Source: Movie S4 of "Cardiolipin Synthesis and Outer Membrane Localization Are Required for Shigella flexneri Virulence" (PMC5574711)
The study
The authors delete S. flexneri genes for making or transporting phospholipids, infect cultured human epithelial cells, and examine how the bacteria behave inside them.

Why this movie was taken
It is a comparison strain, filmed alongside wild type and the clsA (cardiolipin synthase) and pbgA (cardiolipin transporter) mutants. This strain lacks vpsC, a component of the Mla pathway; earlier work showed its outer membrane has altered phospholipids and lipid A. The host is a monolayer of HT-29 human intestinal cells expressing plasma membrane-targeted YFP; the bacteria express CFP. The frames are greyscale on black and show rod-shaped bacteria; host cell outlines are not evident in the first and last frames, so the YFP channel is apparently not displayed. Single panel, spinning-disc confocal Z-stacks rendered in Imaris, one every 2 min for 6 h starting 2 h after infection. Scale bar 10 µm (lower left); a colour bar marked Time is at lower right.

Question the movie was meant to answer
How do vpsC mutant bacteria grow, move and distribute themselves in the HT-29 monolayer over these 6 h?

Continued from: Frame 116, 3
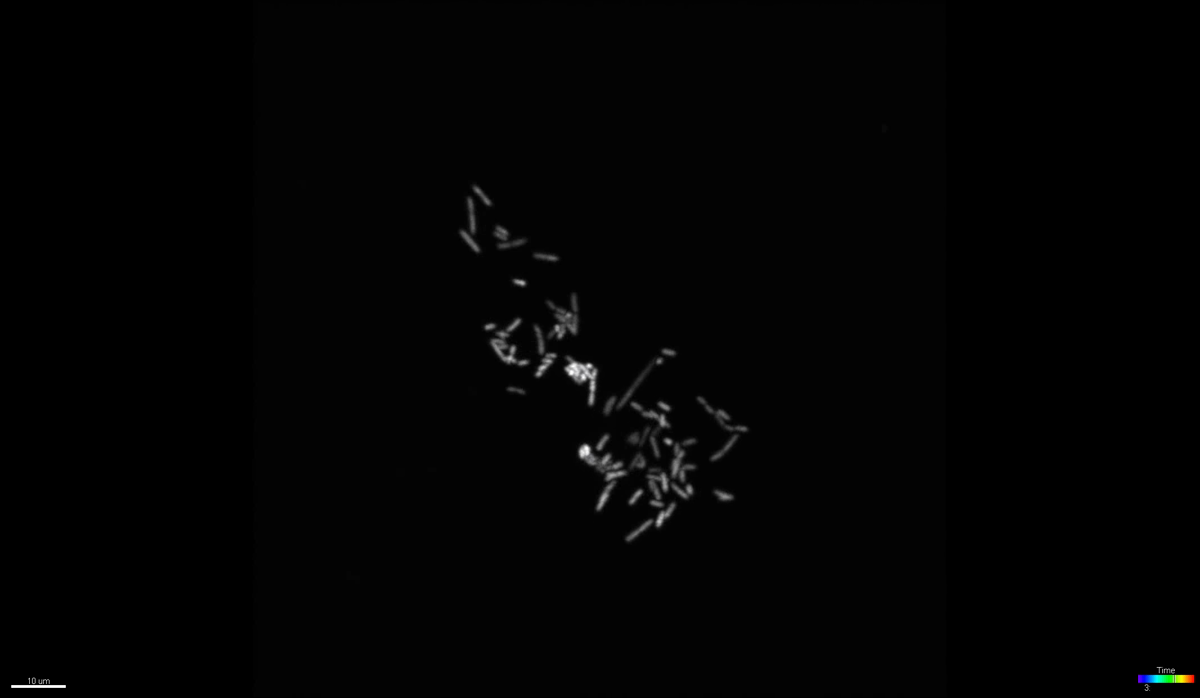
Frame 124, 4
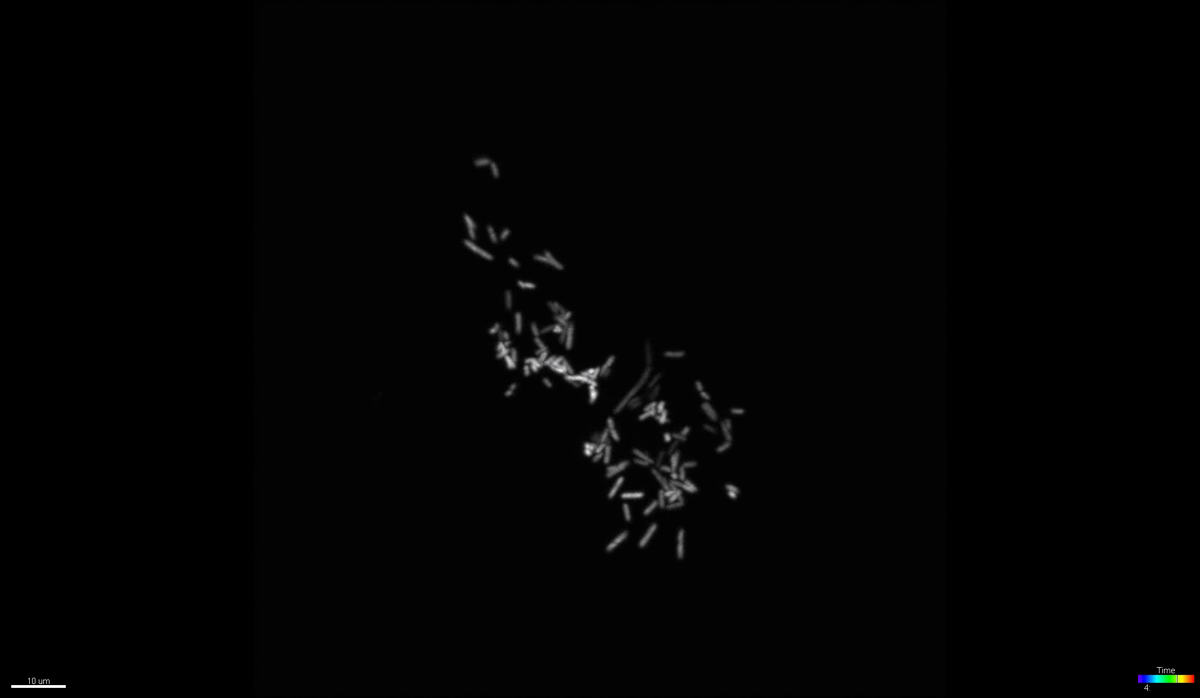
The vpsC mutants are pushing the focus outward at both ends while their packed bundles loosen, lengthening it from about 74 to 82 µm. At the upper end, the leading rod moved some 5 µm away from its family, bent at midcell and now lies as a V-shaped pair about 9 µm from its neighbours, so it probably finished septation while travelling. At the lower edge, several rods swung outward and have stayed there for about 10 min. They could be in protrusions or a newly entered cell, but an earlier excursion here reversed.

The upper bundle, which I called fixed, stretched within minutes into a band joining the neighbouring cluster, too fast for growth alone. Late tail formation or host-cell remodelling could have opened it. The older bright remnant is resolving into separate rods.

The dim rod between the groups now spans about 14 µm. From about 6.5 µm it took some 40 min to double in length without separating, so it probably grew as a filament at a normal rate while septation lagged. A bend has appeared toward its outer end, which may be a late, off-centre division or a second rod joined to it. The count is perhaps 90.

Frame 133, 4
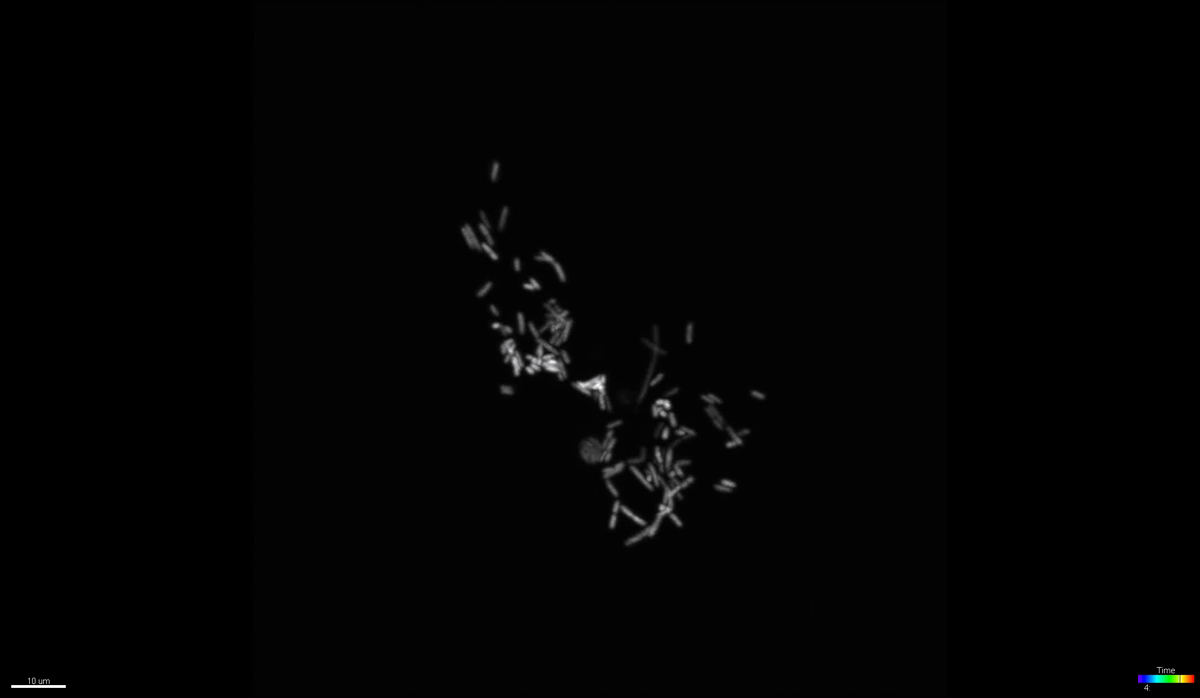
The vpsC mutants are still dividing, but their outward probing has reversed at the lower edge. The outermost lower rods drew back within about 10 min, shortening the focus from about 82 to 75 µm. A second reversal here favors retracting protrusions or turning within one cell over stable spread. At the upper end, the V-shaped pair separated, confirming division. One daughter apparently rejoined the family while the other ranged about 8 µm farther out, then swung back nearly 6 µm in about 2 min, a speed growth cannot explain.

The bright remnant beside the lower group has become a dim, finely textured ball about 5 µm wide. Upright, tightly packed siblings or bacteria held in a vacuole could produce it, so confinement is possible again. The stretched upper band has broken, leaving a separate packed bundle.

The long thread folded sharply at its bend and its outer segment then pivoted independently, so that part is now a separate rod, probably released by an off-centre division. The remaining stretch, roughly 10 µm without a gap, still looks like a filament. The count is perhaps 100.

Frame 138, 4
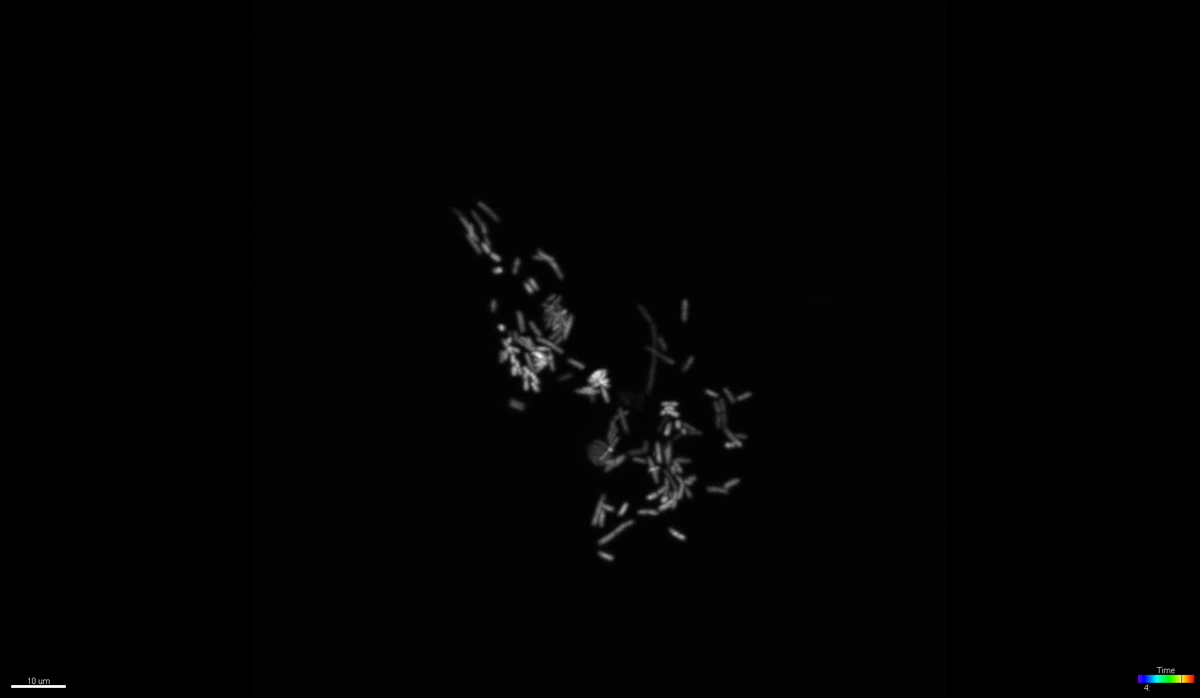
The vpsC mutants are mostly redistributing, and upward exploration has reversed again. The outermost upper bacterium swung around its family, first stretching the focus from about 75 to 81 µm, then came back in, ending roughly 10 µm from its start after about 10 min with the focus near 74 µm. It probably turned within one host cell or sat in a protrusion that failed to resolve. At the lower edge roaming rods repeatedly turned, and one has just emerged 2–3 µm beyond them. Such fast, changing paths fit actin-based motility, with no sign that it fails without VpsC.

Two packed groups in the upper part have merged into one tangle, which host-cell remodelling could also cause. The textured ball persists nearly in place with its fine stripes intact, which suits tightly held siblings. The dim thread now bends through about 17 µm; its jointed shape favours rods end to end, but its longer pieces could still be filaments. The count, around 110, has risen only a little over so short an interval.

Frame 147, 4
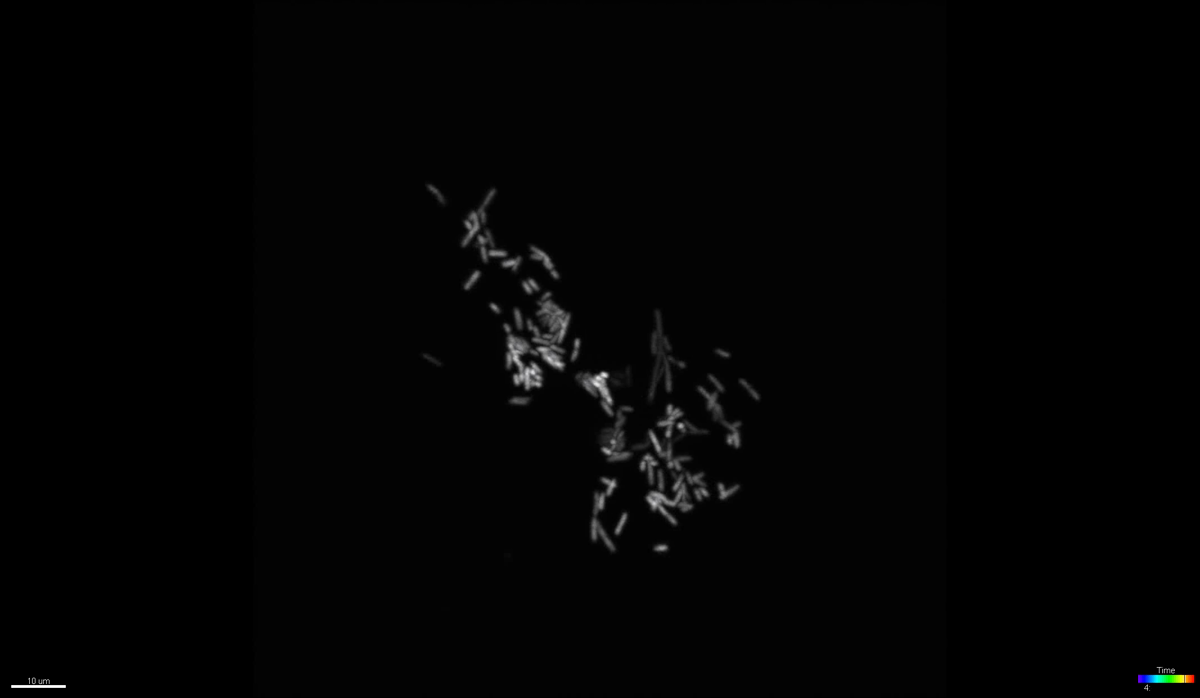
The vpsC mutants are again extending the focus, from about 74 to 80 µm, mainly because one upper rod moved some 9 µm beyond its family. Earlier excursions there reversed, so this is not yet spread. Two other rods appeared more than 10 µm outside the flanks; one vanished within 2 min and the other has only just appeared. Fast actin-driven runs could produce this, but neither can be traced back, so unattached extracellular bacteria are possible.

At the lower edge, the outermost rod slid sideways about 8 µm within a few minutes, then turned back without moving outward. This supports bacteria being guided along a host membrane, though none is shown.

The dim streak folded at its joint into a fork of side-by-side pieces. It is therefore probably several rods, which weakens the single-filament reading, although pieces of perhaps 8 µm may be late in dividing. The textured ball has become less sharply striped, perhaps loosening. About 120 rods suggest only modest growth.

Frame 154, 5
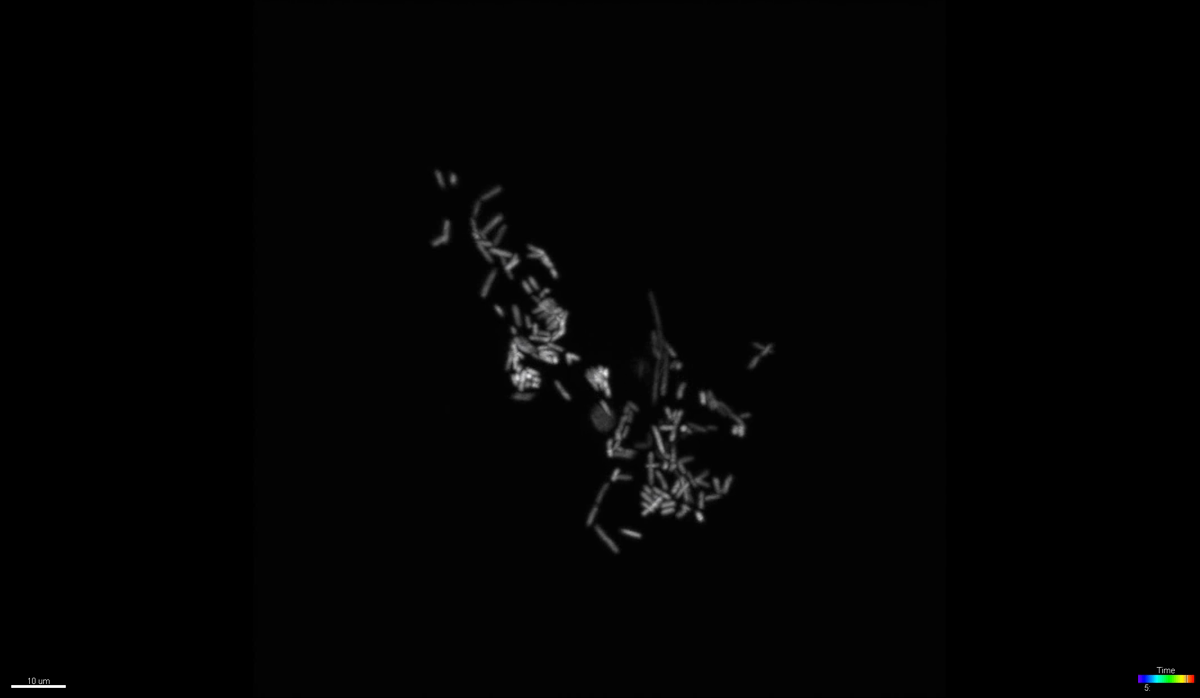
The vpsC mutants are again advancing at the upper end and one flank, and this time an outlying bacterium stayed out and probably divided. The single upper outlier resolved into two short cells within about 2 min, and both held position for the rest of this roughly 14 min interval. They lasted longer than several earlier excursions that reversed, but entry into a new host cell is not yet shown: in HT-29 cells, wild-type bacteria spent on average about 36 min in a protrusion before it became a vacuole (PMC4236203). Behind them, another rod swung out of the family and became a bent or V-shaped pair. On the opposite flank, two rods converged and crossed about 12 µm beyond the nearest group, consistent with actin-based motility.

The faint strays beyond the other flank vanished within minutes, which favors unattached extracellular bacteria. The textured ball shifted about 4 µm and became rounder and more compact, so I was wrong to suggest it was loosening; vacuolar confinement gains some support, though no membrane is shown. The fork's upper piece slid outward, again suggesting separate long rods. The count has risen little, perhaps to 130.

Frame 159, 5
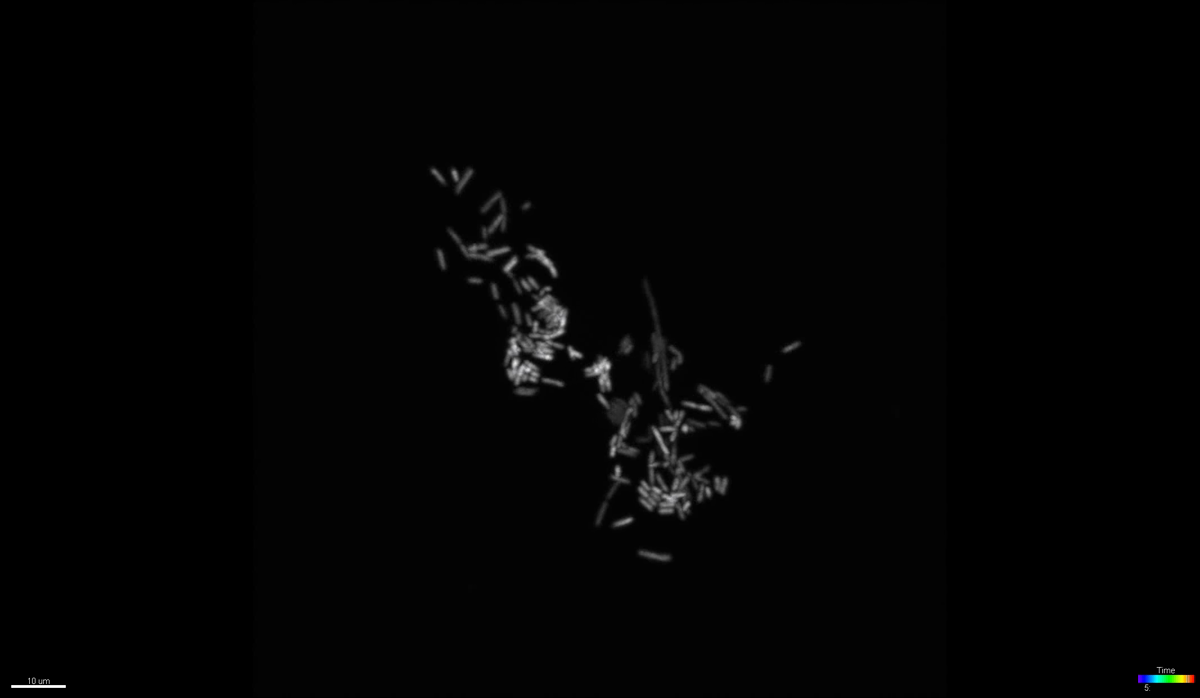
The vpsC mutants are keeping an outpost at the upper end and sending rods outward elsewhere, lengthening the focus from about 81 to 84 µm in roughly 10 min. The outlying pair has stayed beyond its family and become three rods. A short cell, perhaps tilted upright, lay flat as a long rod and then opened into a V, so division is likely, though an overlapping rod could have been hidden. The outpost is now over 20 min old, which is unlike the briefest excursions, but protrusion and vacuole stages together last about an hour for wild type in HT-29 cells (PMC4236203). These bacteria could therefore be in a protrusion, a vacuole or a new host cytosol, or still in their original cell.

At the lower edge, a rod of about 5–6 µm moved some 6 µm within a few minutes, then slid sideways and stayed out. The speed fits actin-based motility, but earlier excursions here reversed. The crossed flank rods separated, one moving farther out. The bent pair behind the outpost did not stay together, and its members cannot be traced confidently.

The textured ball moved a few micrometres, remaining round, while most packed rods held their places. Motile and confined bacteria therefore still coexist.

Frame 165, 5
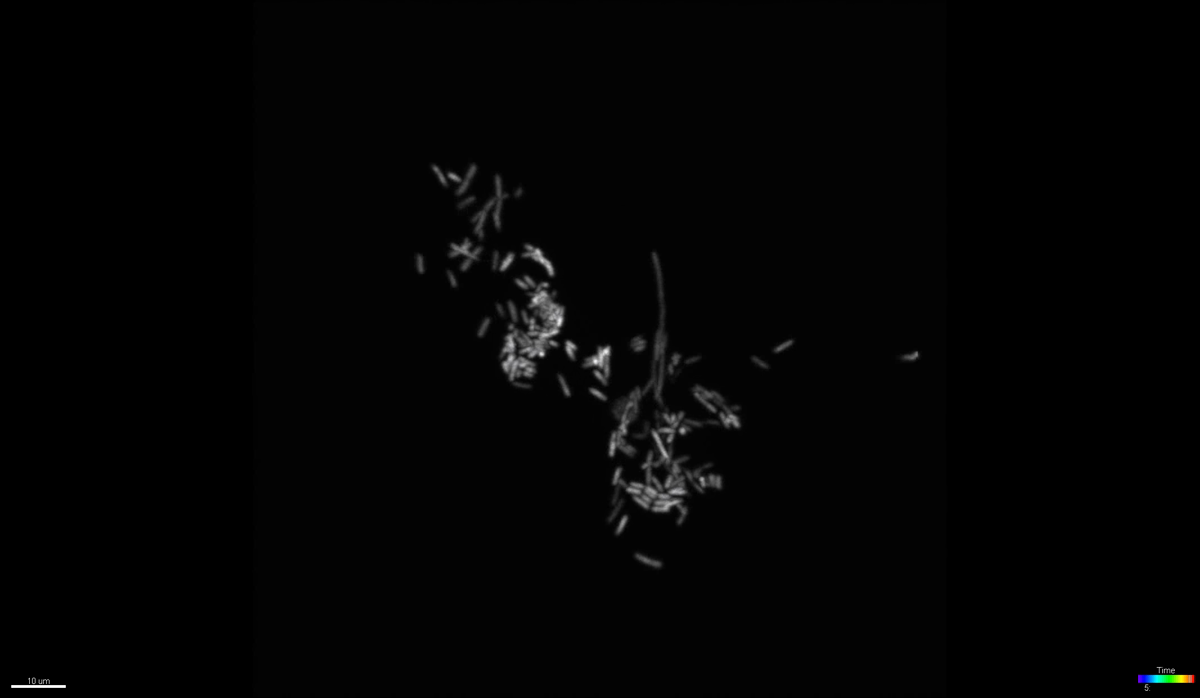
The vpsC mutants are holding the ground they gained: the focus stays about 84 µm long, stray bacteria aside, and its outposts persist. The three-rod group at the upper end barely moved over about 12 min, and the lower outlier only pivoted slightly. A brief failed protrusion is now less likely at the upper end, where rods have stayed out for over 30 min, but a long-lived protrusion or an unopened vacuole would look the same without membranes. The paired flank rods also stayed out, while a third appeared near them and was probably the one seen next at the lower group, a fast run that fits actin-based motility.

The dim streak's upper piece advanced gradually about 5 µm and now shows some 14 µm without a clear joint, so I discounted a filament too readily. It could be elongating or sliding along its neighbours. Packed lower rods have aligned in a curved row, probably against a host membrane.

A stray moved about 20 µm in 2 min, if it is one bacterium, favouring extracellular drift. The count, around 135, shows little rise.

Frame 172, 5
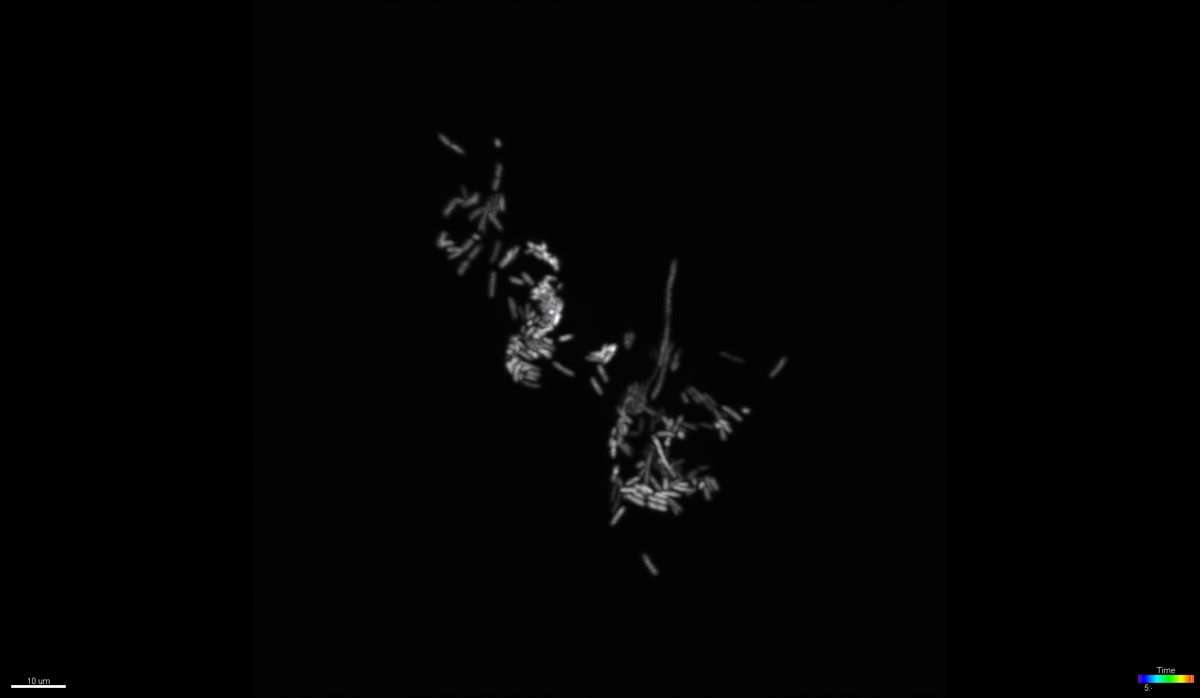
The vpsC mutants are moving outward again at the upper end, but the outpost there has broken up, so it was not a settled colony. Within minutes its rods turned and separated, and newcomers appear to have come up from the family behind. One rod of about 5 µm now leads, with a pale midcell suggesting a septum, and the focus has lengthened from about 84 to 90 µm. Beside it, a bacterium became a dot and held its place for several frames, probably standing on end in the epithelium. Renewed travel fits actin-based motility in the cytosol, whether of a new host cell or one entered earlier.

The lower outlier mainly pivoted. The faint flank rod drew about 5 µm inward, while the distant stray vanished within 2 min, again favouring extracellular drift.

The dim streak stopped advancing; its jointless upper arm, roughly 15 µm long, swung sideways as one piece, which favours a filament with failed septation. The textured ball and packed bundles persist. The count shows no clear rise.

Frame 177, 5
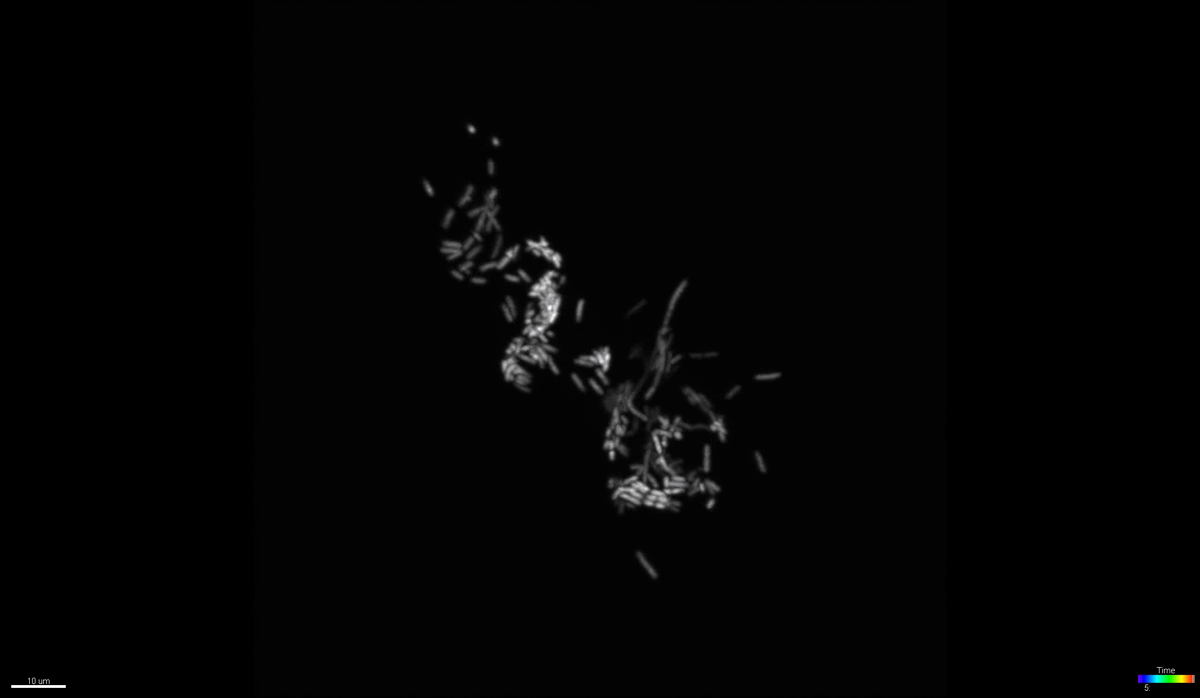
The vpsC mutants are finishing a division at the advancing tip while single bacteria keep probing outward, so over about 10 min the focus spreads sideways but stays near 88 µm long. The leading rod with the pale midcell folded into a V, confirming septation. Its daughters then apparently separated within minutes to about 13 µm apart, far too fast for growth and consistent with actin-based motility acquired soon after division. One now appears as a dot, probably tilted upright. The earlier dot beside it has held its place.

On the flank, a rod left the lower group's edge and moved some 8 µm, remaining outside as in a protrusion or neighbouring cell. Another roamed beside the upper bundle, whose packed rods stayed put.

The textured ball has lost its crisp outline and stripes, and a curved rod lies at its edge. Siblings may be escaping confinement, although a shift in depth could blur them. The dim streak's arm bent and drew back about 4 µm, so filament or overlapping rods remains unresolved.

